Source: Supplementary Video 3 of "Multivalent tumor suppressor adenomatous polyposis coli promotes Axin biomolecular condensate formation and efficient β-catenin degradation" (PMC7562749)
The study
The authors purify fragments of the intrinsically disordered region of APC, which carries several β-catenin-binding (20R) and Axin-binding (SAMP) motifs, and test their physical behaviour in solution. They also express the fragments in SW480 colorectal cancer cells.

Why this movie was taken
The fragment 20R2-7 (amino acids 1351–2070) forms micrometre-sized spherical granules when the salt concentration is lowered. This time lapse, without bleaching, is one of the tests of the granules' physical nature. There are no cells: the sample is 25 µM protein made in E. coli, in 150 mM NaCl, imaged 30–60 min after preparation. About 5% of the protein is SNAP-tagged and labelled with SNAP-Surface 549, so bright areas show where labelled protein is. Spinning disk confocal, 63× objective, single greyscale panel. The methods give 5 s between time-lapse images and 100 frames in total; this file has 29 frames and no printed clock, so its exact time span is unsure. Scale bar 2 µm.

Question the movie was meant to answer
How do the granules' shape, position and number behave over time, and what does this say about their physical state?

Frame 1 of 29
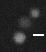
APC fragment 20R2-7 has condensed here into separate protein-rich granules, with a dilute phase of the same protein around them. In cells, this disordered stretch of APC works as a flexible scaffold: its 20R motifs bind β-catenin and its SAMP motifs bind Axin, helping the destruction complex mark β-catenin for degradation. This sample contains no cells and no partner is listed, so the granules probably form by APC chains binding each other through many weak contacts. Because lowering the salt promotes them, charge attraction, which salt ions screen, is a likely contributor.

Two granules are clear, one about 2 µm across and a smaller one about 1.4 µm, both bright with labelled protein against a dark surround. Between them lies a faint, diffuse patch, probably a third granule above or below the focal plane. The rounded outlines fit liquid droplets, whose surface tension minimises their area, but blur alone would also round a small solid clump, and a gel could set in this shape.

The time lapse can separate these options. Liquid droplets that drift into contact should merge and relax into one larger sphere, whereas solid particles should stick and keep their outlines. At this moment the two clear granules are apart, and no fusion can yet be judged.

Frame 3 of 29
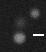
The faint granule is probably drifting freely through the dilute phase while the two clear ones stay put. Its out-of-focus haze almost disappears and then returns weakly, about 0.7 µm away and now nearer the larger granule. A sphere of about 1 µm radius in water should diffuse 1–2 µm along each axis in 5 s, so Brownian motion in and out of the focal plane can explain this without the granule dissolving and re-forming. The haze could also come from more than one passing granule.

Free granules of this size should wander just as much, so the near-stillness of the two clear granules suggests they are resting on or stuck to the glass. That says nothing about whether their interiors are liquid. Both keep their size and rounded outline, with no sign of growth, shrinkage or spreading. The haze stays separate from the larger granule, so fusion remains untested.

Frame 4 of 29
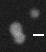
A third granule has drifted into focus and met the larger one, giving the first real test of whether APC 20R2-7 granules are liquid. The haze is gone from its earlier position, so the arrival is probably that same granule, which covered 1–2 µm within one interval, as free diffusion allows. The anchored granule has hardly moved.

Together they form one elongated body about 4 µm long and 2 µm wide, with a shallow notch on one side and almost none on the other. Two rigid spheres that only touched should leave a deep cleft on both sides, so the broad bridge suggests that APC chains are already mixing across the junction and surface tension is filling the neck. Blur, or partial overlap in depth, could also hide a cleft, and the slightly brighter junction fits overlap.

Contact is therefore clear, but fusion is only probable. Liquid droplets should round up into one sphere about 2.5 µm across, whereas stuck gels would stay elongated. The distant small granule is unchanged.

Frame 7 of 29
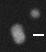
The two granules are now merging into one body, which strengthens the case that condensed APC 20R2-7 is liquid. Step by step, the pair shortens from about 4.1 to 3.6 µm and thickens slightly, while the notch at the junction fills until only a faint shoulder remains. Surface tension is probably driving this, pulling protein into the concave neck and drawing the far end inward. The opposite end, probably the anchored granule, barely moves. A rigid pair tilting out of the focal plane would also look shorter, but would not readily become thicker and lose its notch.

Relaxation is slow and incomplete, because the body is still an oval, well short of the expected sphere. If frames are 5 s apart, this took about 15 s, suggesting a viscous droplet with low surface tension, as in many other protein condensates. Adhesion to the glass could also slow it, and a soft gel could still stall here. The isolated small granule stays round and in place, so the change of shape is specific to the touching pair. It looks about 15% brighter and therefore slightly wider than at the start, and the merged body brightens a little too, so a small focus shift explains this more simply than protein uptake.

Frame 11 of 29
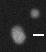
The merged granule keeps rounding up, as a viscous liquid should when surface tension pulls its APC chains toward a sphere. The far end, contributed by the arriving granule, has drawn in a further 0.3–0.4 µm while the anchored end stays put. The body is now a broad egg about 3.3 µm long and slightly wider than before, with only a faint shoulder left at the old junction.

Shortening per frame has slowed compared with the first steps after contact, as expected when curvature differences, and so the driving pressure, decline. The fuller flanks argue against simple stacking, but the far end is dimmer, so it may be thinner or tilted out of focus, exaggerating the shortening. The fine internal texture changes with compression and is not evidence of flow; with one dye on both granules, mixing itself cannot be seen.

A gel could still stall before becoming round. The isolated granule remains round and unchanged in size.

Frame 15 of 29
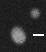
The merged granule is still relaxing toward a sphere, but more slowly. It shortens only from about 3.3 to 3.1–3.2 µm over four frames, little more than the frame-to-frame blur at its edge. The remaining shoulder flattens, leaving an almost smooth oval. This fits a viscous liquid: as the concave neck disappears, curvature becomes more even around the surface, so surface tension has less pressure difference with which to move APC chains.

The end contributed by the arriving granule is now nearly as bright as the rest. A body tilting farther out of focus should dim there as it shortened, so this weakens the tilt explanation and suggests the labelled protein is levelling into one body of similar depth.

Relative to the expected 2.5 µm sphere, more than half of the excess length has gone since contact, over about 55 s if frames are 5 s apart. Adhesion to the glass or partial gelation could still halt it as an oval. The isolated granule holds its place and size.

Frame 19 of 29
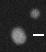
The merged granule goes on rounding up, now mainly by filling out sideways. Since the last note its length has eased only from about 3.2 to 3.1 µm, close to the frame-to-frame blur, but together with a slightly larger width the ratio of length to width falls from about 1.29 to 1.24. The old shoulder fades further and the end brought by the arriving granule becomes a little broader. This fits APC chains still flowing slowly under surface tension, which drives them less as curvature evens out. The body has lost a smaller share of its remaining elongation than in the four frames before, so stiffening or drag from the glass may be slowing it too.

If the body is as deep as it is wide, its volume has stayed near that of a 2.6–2.7 µm sphere since contact, so protein has been redistributed rather than gained or lost. The 2.5 µm I expected was slightly low because the arriving granule was the larger partner, about 2.2 against 2.0 µm. The body's centre now lies only about 0.4 µm from where the anchored granule sat, compared with 1 µm at contact. A free pair should round up about its shared centre, so adhesion probably holds the anchored side while the arriving granule's protein is drawn toward it.

The isolated granule keeps its size and place, and no new granule arrives, so nothing suggests that the larger body grows at its expense.

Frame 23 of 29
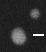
The merged granule is still relaxing, slowly but without a halt. Its length falls from about 3.1 to 3.0 µm while its width stays near 2.5 µm, so the ratio of length to width drops from about 1.24 to 1.20. Each step is no larger than the flicker at the edge, but together they continue the trend of the previous four frames at much the same rate. The end brought by the arriving granule keeps its fuller outline, so APC chains have not drawn back from it.

The pace is informative. The body loses about a sixth of its remaining elongation over these four frames, whereas it lost nearly a third over four frames soon after contact. A simple viscous droplet should lose a roughly constant share per unit time, so something may be adding resistance: drag where the droplet touches the glass, or APC chains forming longer-lived contacts as the condensate ages. With steps this close to the edge flicker the difference is only suggestive, and the images cannot separate these causes. A set gel or an edge pinned all round would not keep rounding up.

The isolated granule keeps its size, place and round outline, with no sign of exchange between the two.

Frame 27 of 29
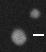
The merged granule keeps rounding up, and APC chains therefore probably still rearrange under weak surface tension. Its length falls from about 3.0 to 2.9 µm while its width stays near 2.5–2.6 µm, so the ratio of length to width drops from about 1.20 to 1.13. About a third of the elongation that remained four frames ago is gone, so the resistance suspected earlier has not brought the droplet to a stop. The end brought by the arriving granule becomes blunter and rounder, continuing its gradual broadening. Complete gelation or firm pinning to the glass is now less likely, although partial adhesion or stiffening could still slow this last step.

About 115 s after contact, if frames are 5 s apart, two granules have become one nearly round body with no visible junction. This is what viscous liquid droplets do, whereas rigid particles would have kept their cleft. The centre of the body has moved to within about 0.25–0.3 µm of the anchored granule's original place, so the arriving granule's protein has gathered around the anchored one. The isolated granule remains round and unchanged in size and place, with no neighbour to fuse with.

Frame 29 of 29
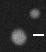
The merged granule is still rounding slightly as the movie ends: it is a smooth, nearly round body about 2.8 µm long and 2.6 µm wide. The change over these two frames alone is close to the edge flicker, but it lies on the steady trend of the last ten frames, so the shape has not visibly arrested.

Across the movie, three granules became two through one contact, assuming the early haze was the arriving granule, and the joined pair rounded up without leaving a visible seam. APC 20R2-7 therefore behaves as a viscous liquid, or at least a slowly flowing viscoelastic one, rather than a rigid aggregate. If frames are 5 s apart and the end point is a sphere, the excess elongation fell by a factor of e in roughly 50–60 s, or about 25–30 s per µm of droplet size. That is slow: four model condensates fused in optical traps took about 0.03–1.8 s at 3 µm radius, although those were free of any surface (PMC8514506).

The remaining elongation is small, about 10%, and need not mean that the droplet is stuck, because relaxation had not finished. Drag from the glass or partial stiffening may still contribute to the slowness. One fusion, without Axin or β-catenin, also cannot show how APC behaves inside the destruction complex.

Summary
APC fragment 20R2-7 condenses into protein-rich granules that coexist with a dilute phase, probably held by many weak, partly electrostatic contacts between disordered chains. Times assume 5 s per frame.

At first, two granules stay in place, probably resting on the glass, while a third is an out-of-focus haze. By frame 4 (about 15 s) a granule, probably that third one, has met the larger anchored granule, making a body about 4 µm long with a shallow, one-sided notch. The notch fills and the body shortens to about 3.6 µm by frame 7 (30 s), 3.2 µm by frame 15 (70 s) and 3.0 µm by frame 23 (110 s), ending at about 2.8 by 2.6 µm (140 s). Its length-to-width ratio falls throughout, from 1.9 to about 1.1, more slowly with time but without a plateau.

Surface tension pulling flowing APC chains toward a sphere explains this course, including its slowing as curvature evens out. The estimated volume stays nearly constant, so protein is redistributed, mostly toward the anchored side. The isolated granule stays round and in place; it looks slightly brighter and wider after frame 4, probably through a small focus shift.

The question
The movie gives good support for a liquid-like state. Clear granules fall from two plus a haze (frame 1) to two, through one contact (frame 4). The joined pair loses its notch, shortens and becomes nearly round without a visible seam (frames 7–29), whereas rigid aggregates should have kept a cleft and their length. Position changes mainly for the arriving granule; the others barely move.

The body is still slightly elongated and still rounding at the end, so a viscoelastic fluid or drag from the glass remains possible, but complete gelation is unlikely. One event, an uncertain frame interval and a single label leave viscosity and internal mixing unmeasured here. Companion movies of the same fragment agree: a second pair also fuses and rounds up, and droplets bleached on one side regain much of the signal there.

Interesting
1. The bridge is already broad in frame 4, at most one interval after contact first appears, yet rounding takes over 100 s. Droplets of a short APC peptide, p20R5CK1, were shown merged 6 s after fusion (PMC10095272), so the many motifs of 20R2-7 may make it more viscous, or its contacts may strengthen with age. The granules may also overlap in depth or have touched earlier out of focus. I am unsure. Faster three-dimensional imaging of fragments of different length and age would test this.

2. The body's centre ends only about 0.2 µm from the anchored granule's original place, against 1 µm at contact. A free pair should round up about its shared centre, so adhesion to glass probably holds the anchored side and may slow the rounding. I am fairly confident about anchoring, less about slowing. Fusions on passivated glass, or between suspended droplets in optical traps, would show it.

3. The isolated granule looks roughly 10–20% wider by the end, depending on where its edge is drawn, and most of the change comes with a rise in brightness between frames 4 and 8 that the merged body partly shares. A focus shift is the simplest cause; protein uptake is possible. Confidence in real growth is low. Volume measurements from z-stacks, with total fluorescence, would separate these.

